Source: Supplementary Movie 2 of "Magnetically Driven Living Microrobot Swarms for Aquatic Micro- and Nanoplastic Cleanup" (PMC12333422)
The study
The authors culture the bacterium Magnetospirillum magneticum strain AMB-1, which swims with flagella and carries chains of magnetite crystals (magnetosomes). They apply different external magnetic fields from electromagnetic coils to try to steer the cells, and test their use in removing micro- and nanoplastics from water.

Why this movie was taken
It is part of the basic motion tests, which compare no field, a directional field and rotating fields. Here a rotating field is applied in the X–Y plane. Field strength and frequency for this movie are not stated. Single view, inverted optical microscope, 50× objective, monochrome camera, no fluorescent marker. Three cells are overlaid in cyan, magenta and yellow; dotted lines in the same colours are presumably their tracked paths. The curved red arrow on a flat plane, top right, presumably depicts the field rotation. Labelled "Real time"; no clock. Scale bar 10 µm. The movie number is inferred from file order and this icon.

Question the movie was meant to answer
How do the bacteria move when the magnetic field rotates in the X–Y plane?

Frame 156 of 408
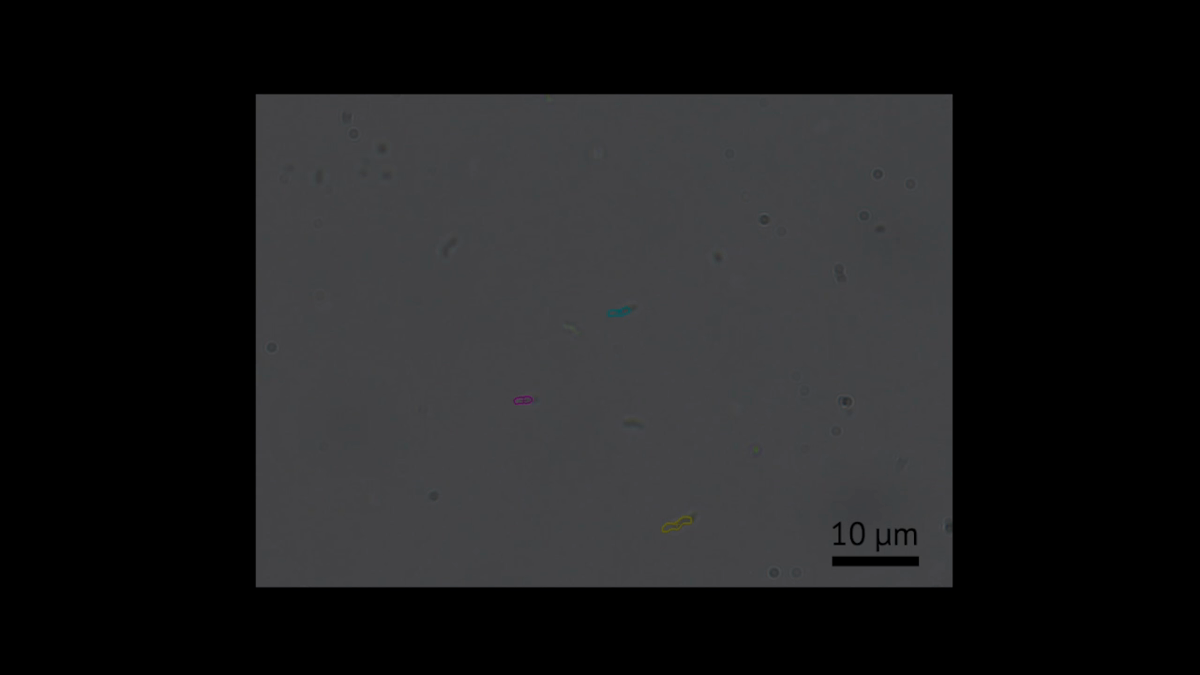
Magnetospirillum magneticum AMB-1 is a small helical bacterium that swims with a flagellum at each pole. Inside it, membrane-bound magnetite crystals line up along a cytoskeletal filament, and from other work their moments add up to a compass needle roughly parallel to the cell's long axis. The two systems do different jobs: the flagellar motors supply thrust, while the field supplies torque that turns the body without pulling it along. At this scale viscosity dominates, so a cell's heading depends on magnetic torque against rotational drag. A field rotating in the X–Y plane asks whether cells can follow that turning, and whether swimming then bends into loops or the bodies simply spin in place. Above a step-out frequency they should slip behind the field.

The three tracked cells lie in or near the focal plane as rods about 2 to 4 µm long, with similar, slightly tilted axes. The longest has a wavy, pinched outline, which fits a spiral turn or possibly a dividing cell. Some untracked elongated bodies point differently, so alignment is not uniform; they may be weakly magnetic, stuck or dead. No track or field arrow is visible yet, so one frame cannot show whether the field is acting or the cells are swimming.

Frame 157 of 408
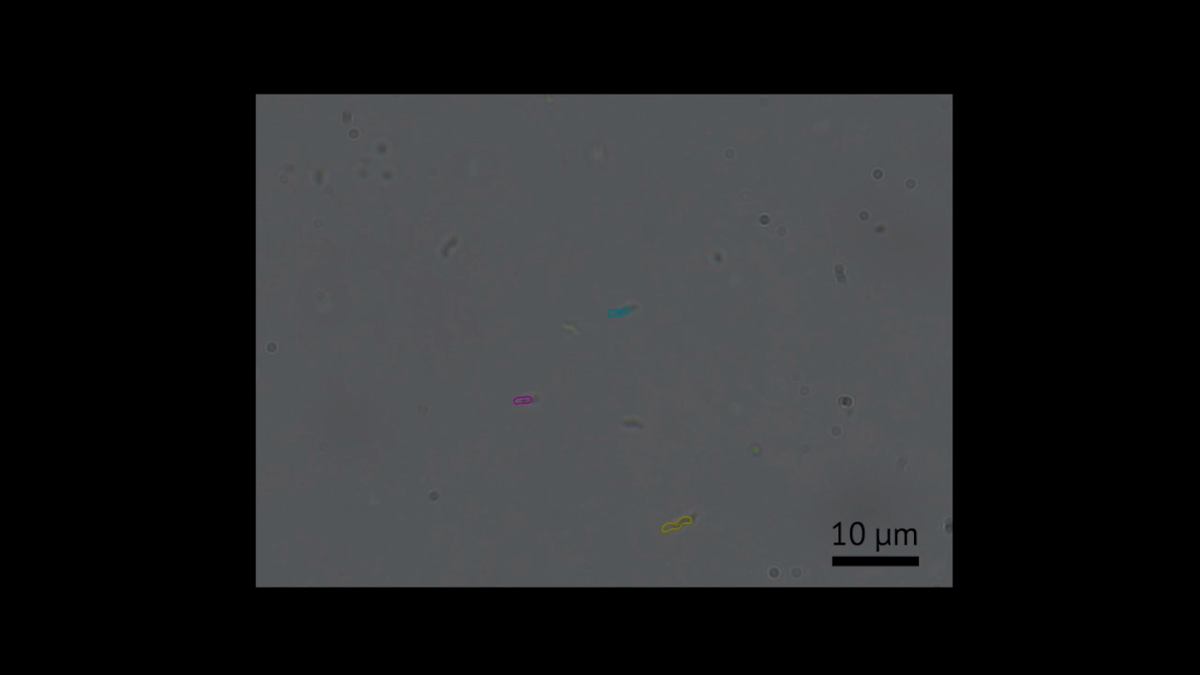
The bacteria show no measurable movement or turning in this one-frame step: all three tracked cells keep the same position and axis, and so do the untracked bodies around them. The whole field brightens evenly, which is a video fade-in and not a response of the cells. From other work, AMB-1 swims at tens of micrometres per second, so at ordinary video rates a free swimmer would shift about a micrometre per frame. The stillness may therefore mean only that the footage is held during the fade, and it says nothing yet about flagellar thrust or magnetic torque.

Each tracked outline has a dark smudge just beyond the same end. This could be part of the cell body left outside the overlay, or a slight offset between overlay and cell. My earlier lengths and the pinched shape came from these drawn outlines, so they are only approximate.

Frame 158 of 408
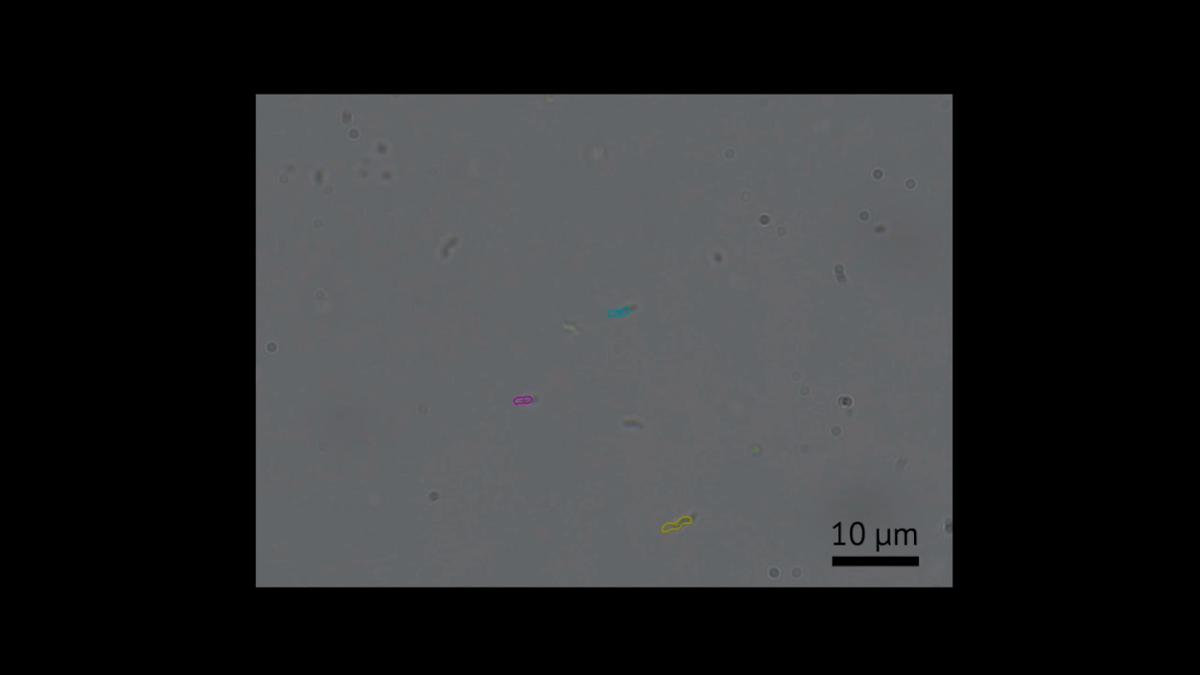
The bacteria again show no swimming or turning. All three tracked cells keep their positions and slightly tilted axes, and the neighbouring untracked bodies stay put too, while the whole field only brightens further with the fade-in. Even the small round bodies, whether coccoid cells or debris, show no clear jitter. Free particles about a micrometre across should wander by roughly 0.1 to 0.2 µm per frame at ordinary video rates, near the limit of what can be seen here. Stillness across motile-looking and passive objects alike therefore makes a held image more likely than a population whose flagella have all stopped, although attachment to the glass could explain some of them.

The dark smudge beyond each tracked outline also keeps its offset, so it does not yet distinguish an uncovered part of the cell from a misplaced overlay. Whether magnetic torque can turn the magnetosome chains with the field remains untested.

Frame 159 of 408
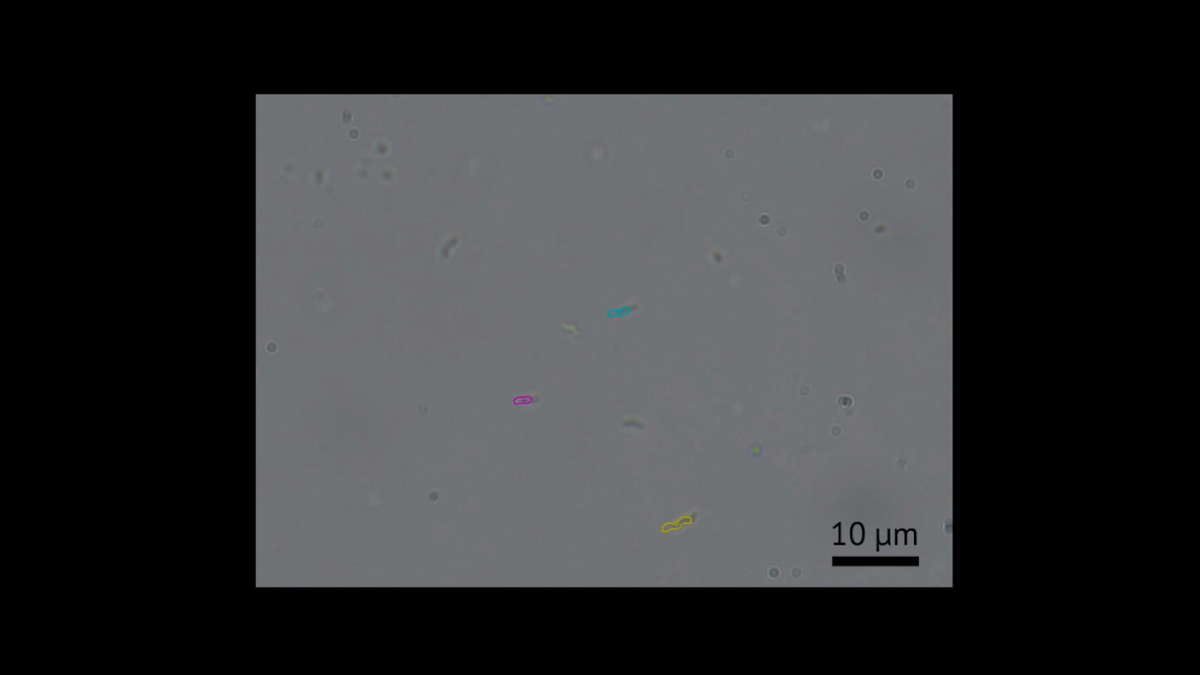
The bacteria still show no swimming or turning. All three tracked cells keep their positions and axes, as do the untracked rods and the small round bodies, while the field brightens further with the fade-in.

Three such steps in a row do add one constraint. If the footage were running at about 30 frames per second (my assumption), a cell locked to a field turning once per second would rotate about 12° per frame, or roughly 36° by now, which would be obvious in rods this long. So either the image is held, which remains the likeliest reading because passive bodies are equally still, or the field is off or turning very slowly, or these cells are not following it. The frames cannot separate these options, so the stillness is not evidence that magnetic torque on the magnetosome chains is too weak to overcome viscous drag.

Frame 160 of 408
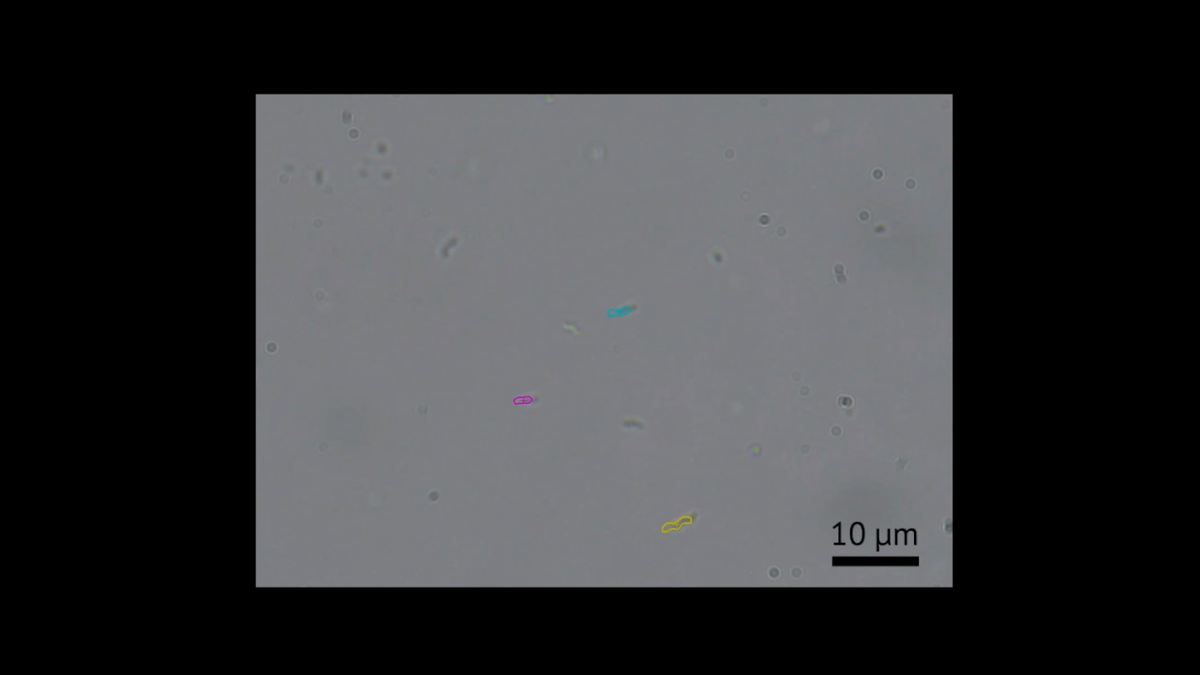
The bacteria again show no swimming or turning: the three tracked cells and the untracked rods around them keep their positions and axes while the fade-in continues. The out-of-focus bodies add a little, because their ring patterns, which change as an object moves up or down through the focal plane, also look the same apart from the overall brightening. There is therefore no sign of sinking, drifting or swimming in depth that a view from below could otherwise miss.

Stillness in all three dimensions, shared by rods and passive-looking round bodies, still fits a held image best, although objects resting on or stuck to the glass would look the same over so short a time. Neither flagellar thrust nor magnetic turning of the magnetosome chains has been tested yet.

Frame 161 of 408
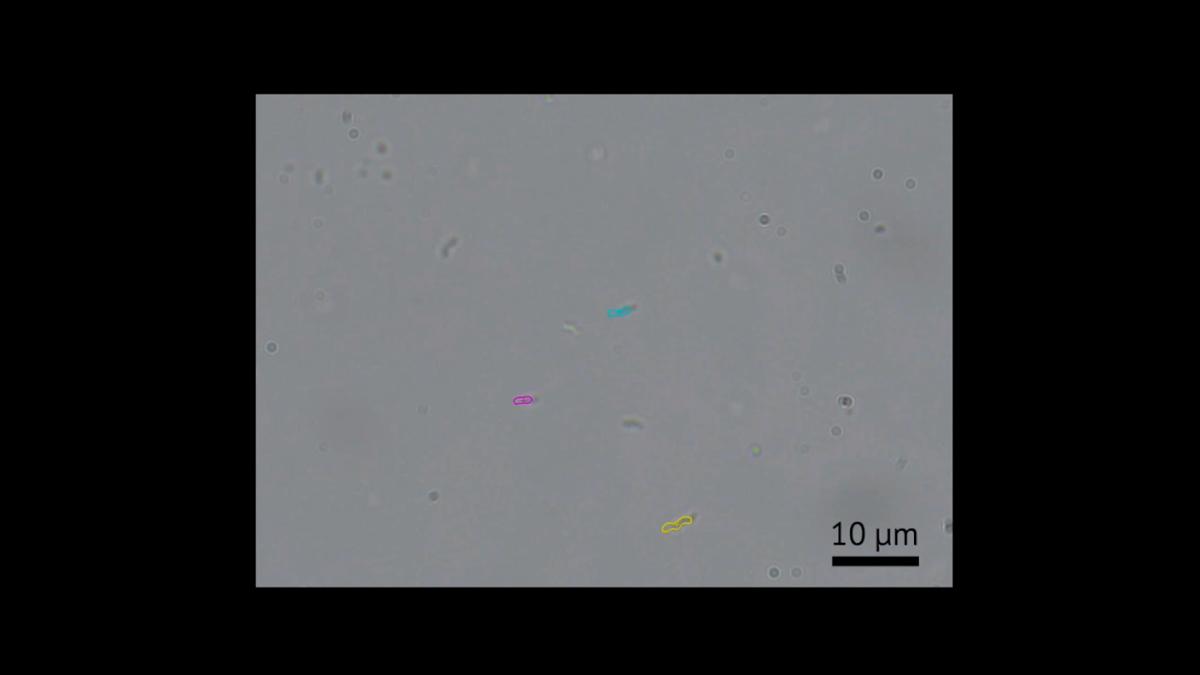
The bacteria still show no swimming or turning. The three tracked cells, the untracked rods and the small round bodies all keep their places and axes, and the only change is further even brightening from the fade-in.

The lengthening stillness does sharpen the passive control. Over the five steps since the first note, at an assumed 30 frames per second, a free particle about a micrometre across should have wandered roughly 0.4 µm along each axis by thermal motion alone. That is large enough to see here, yet none of the round bodies has visibly shifted. Even dead, non-magnetic cells would jitter this much if freely suspended, so loss of flagellar drive or a missing field cannot by itself explain the scene. A held image remains the likeliest explanation, with general attachment to the glass less likely because bodies at different focal depths are equally still. The response of the magnetosome chains to the rotating field is still untested.

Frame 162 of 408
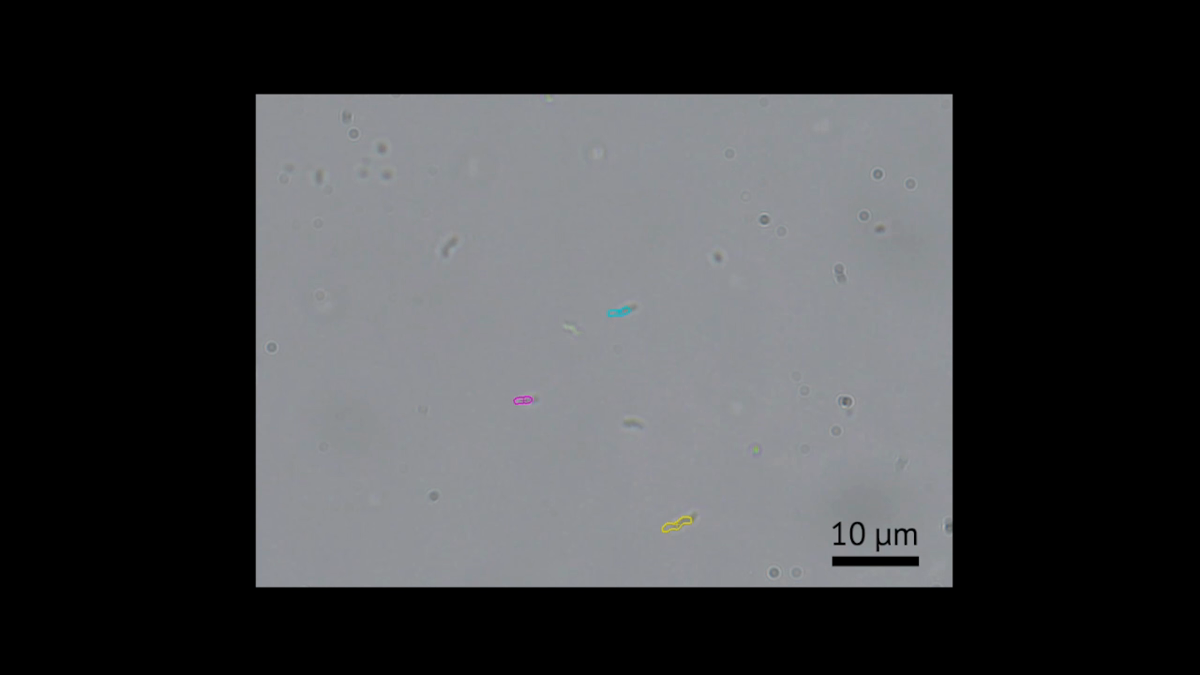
The bacteria still show no swimming or turning. The three tracked cells and the untracked rods keep their positions and axes, and only the even fade-in brightening continues.

The rods now offer a second passive check, through their orientation. By my estimate, a free rod about 3 µm long, even with idle flagella and no field, would turn roughly 15° by thermal rotation over the six steps so far, assuming 30 frames per second. A strong field could pin magnetic cells against that jitter, but it should then hold them along a shared axis, whereas the untracked rods point in different directions and are just as still. This again favours a held image, though attached cells would look the same.

One caution on my last note: some of the round bodies may be dirt on the optics, which would not jitter, so they are a weaker control than I implied. The magnetosome chains' response remains untested.

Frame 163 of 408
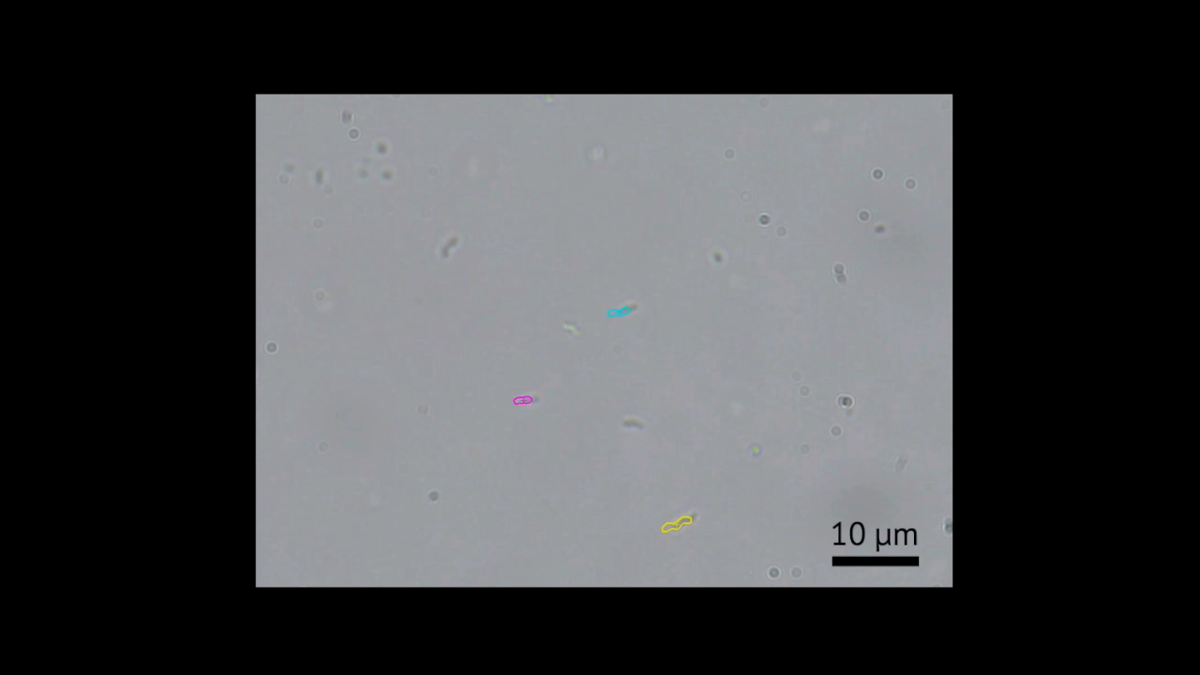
The bacteria again show no swimming or turning: the three tracked cells hold their positions and tilted axes, the untracked rods between them are equally still, and only the even fade-in brightening continues. The interval therefore adds no information about flagellar thrust or about magnetic torque on the magnetosome chains. A held opening image remains the likeliest reading, with attachment to the glass still possible for individual cells.

The useful test will come if the image is released. Cells that swim while their heading follows the rotating field should trace loops, whereas magnetic cells without thrust should turn roughly in place.

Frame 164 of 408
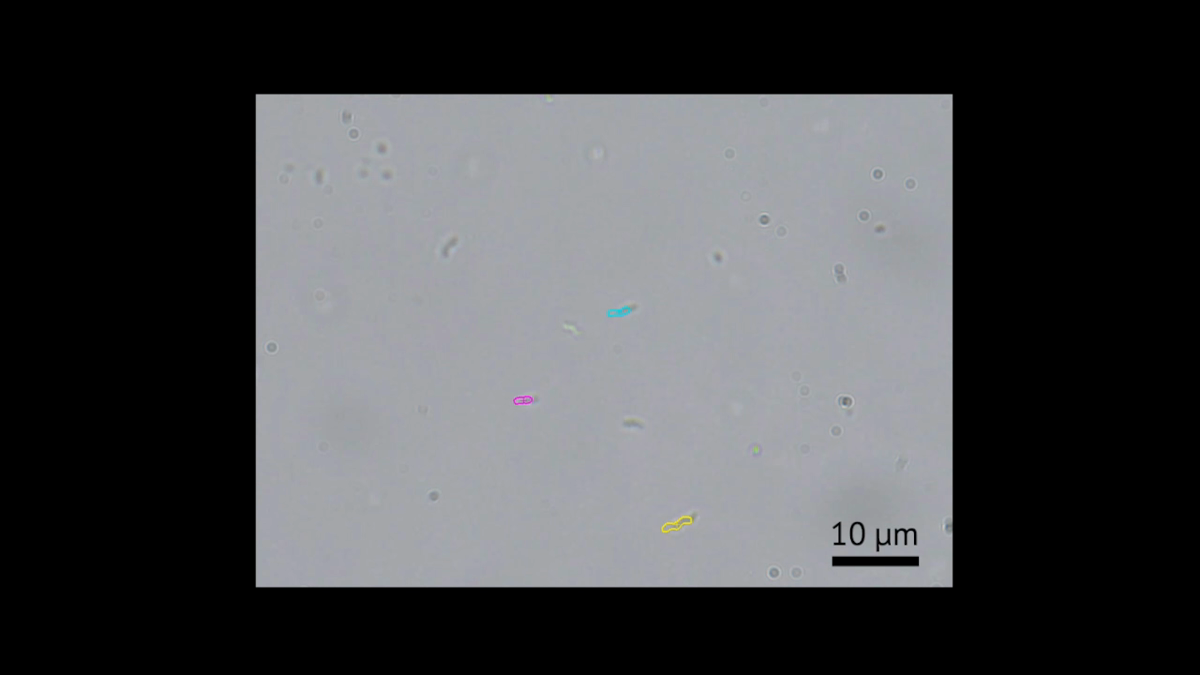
The bacteria still show no swimming or turning. The three tracked cells keep their positions and tilted axes, and the untracked rods and round bodies, including the faint out-of-focus ones to the side of the tracked cells, are equally still while the even fade-in brightening continues. This step therefore adds nothing about flagellar thrust or about magnetic torque on the magnetosome chains, and a held opening image remains the likeliest reading.

The similar tilt of the three tracked cells should not be taken as magnetic alignment either. Three cells chosen for tracking are too few to show it, and an outline cannot reveal which pole is magnetic north, so even parallel bodies could carry opposite moments.

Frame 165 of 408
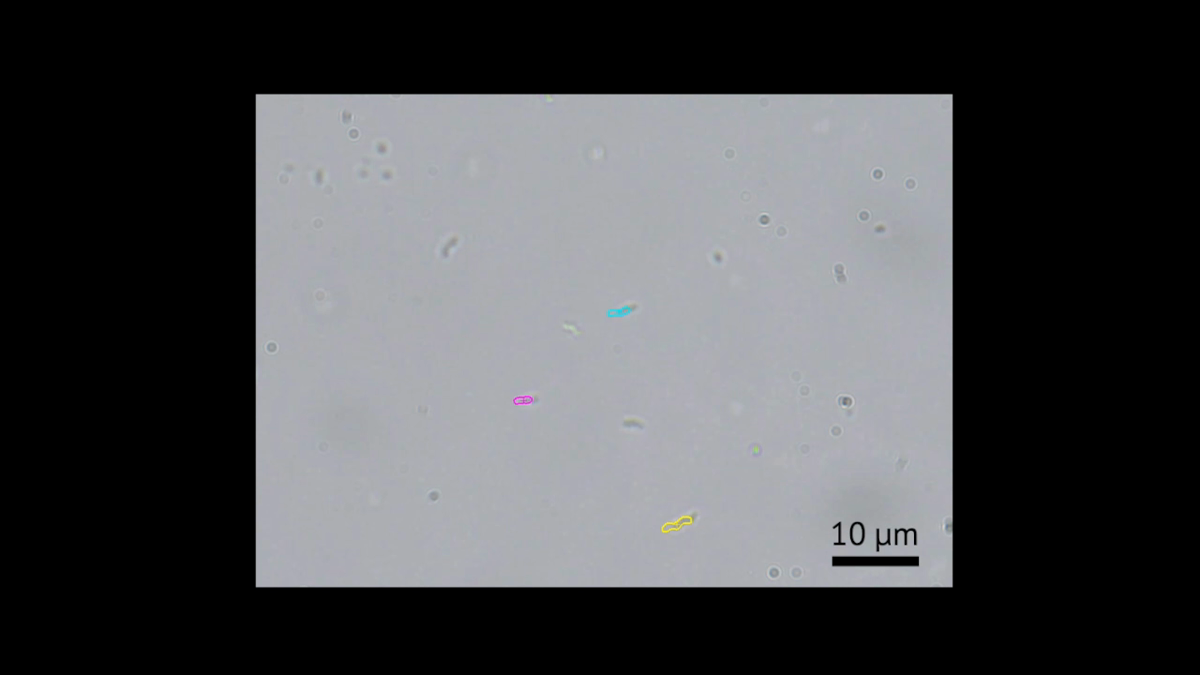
The bacteria still show no swimming or turning. The three tracked cells keep their positions and tilted axes, and the untracked rods and round bodies, in and out of focus, stay where they were while the whole field brightens evenly. A few very faint bodies beside the tracked cells look slightly clearer, but they have not moved, so this is most simply the fade-in lifting their contrast and not cells rising toward the focal plane.

The step therefore adds no evidence about flagellar thrust or about magnetic torque on the magnetosome chains. A held opening image remains the likeliest reading, and the cells' response to the rotating field is still untested.

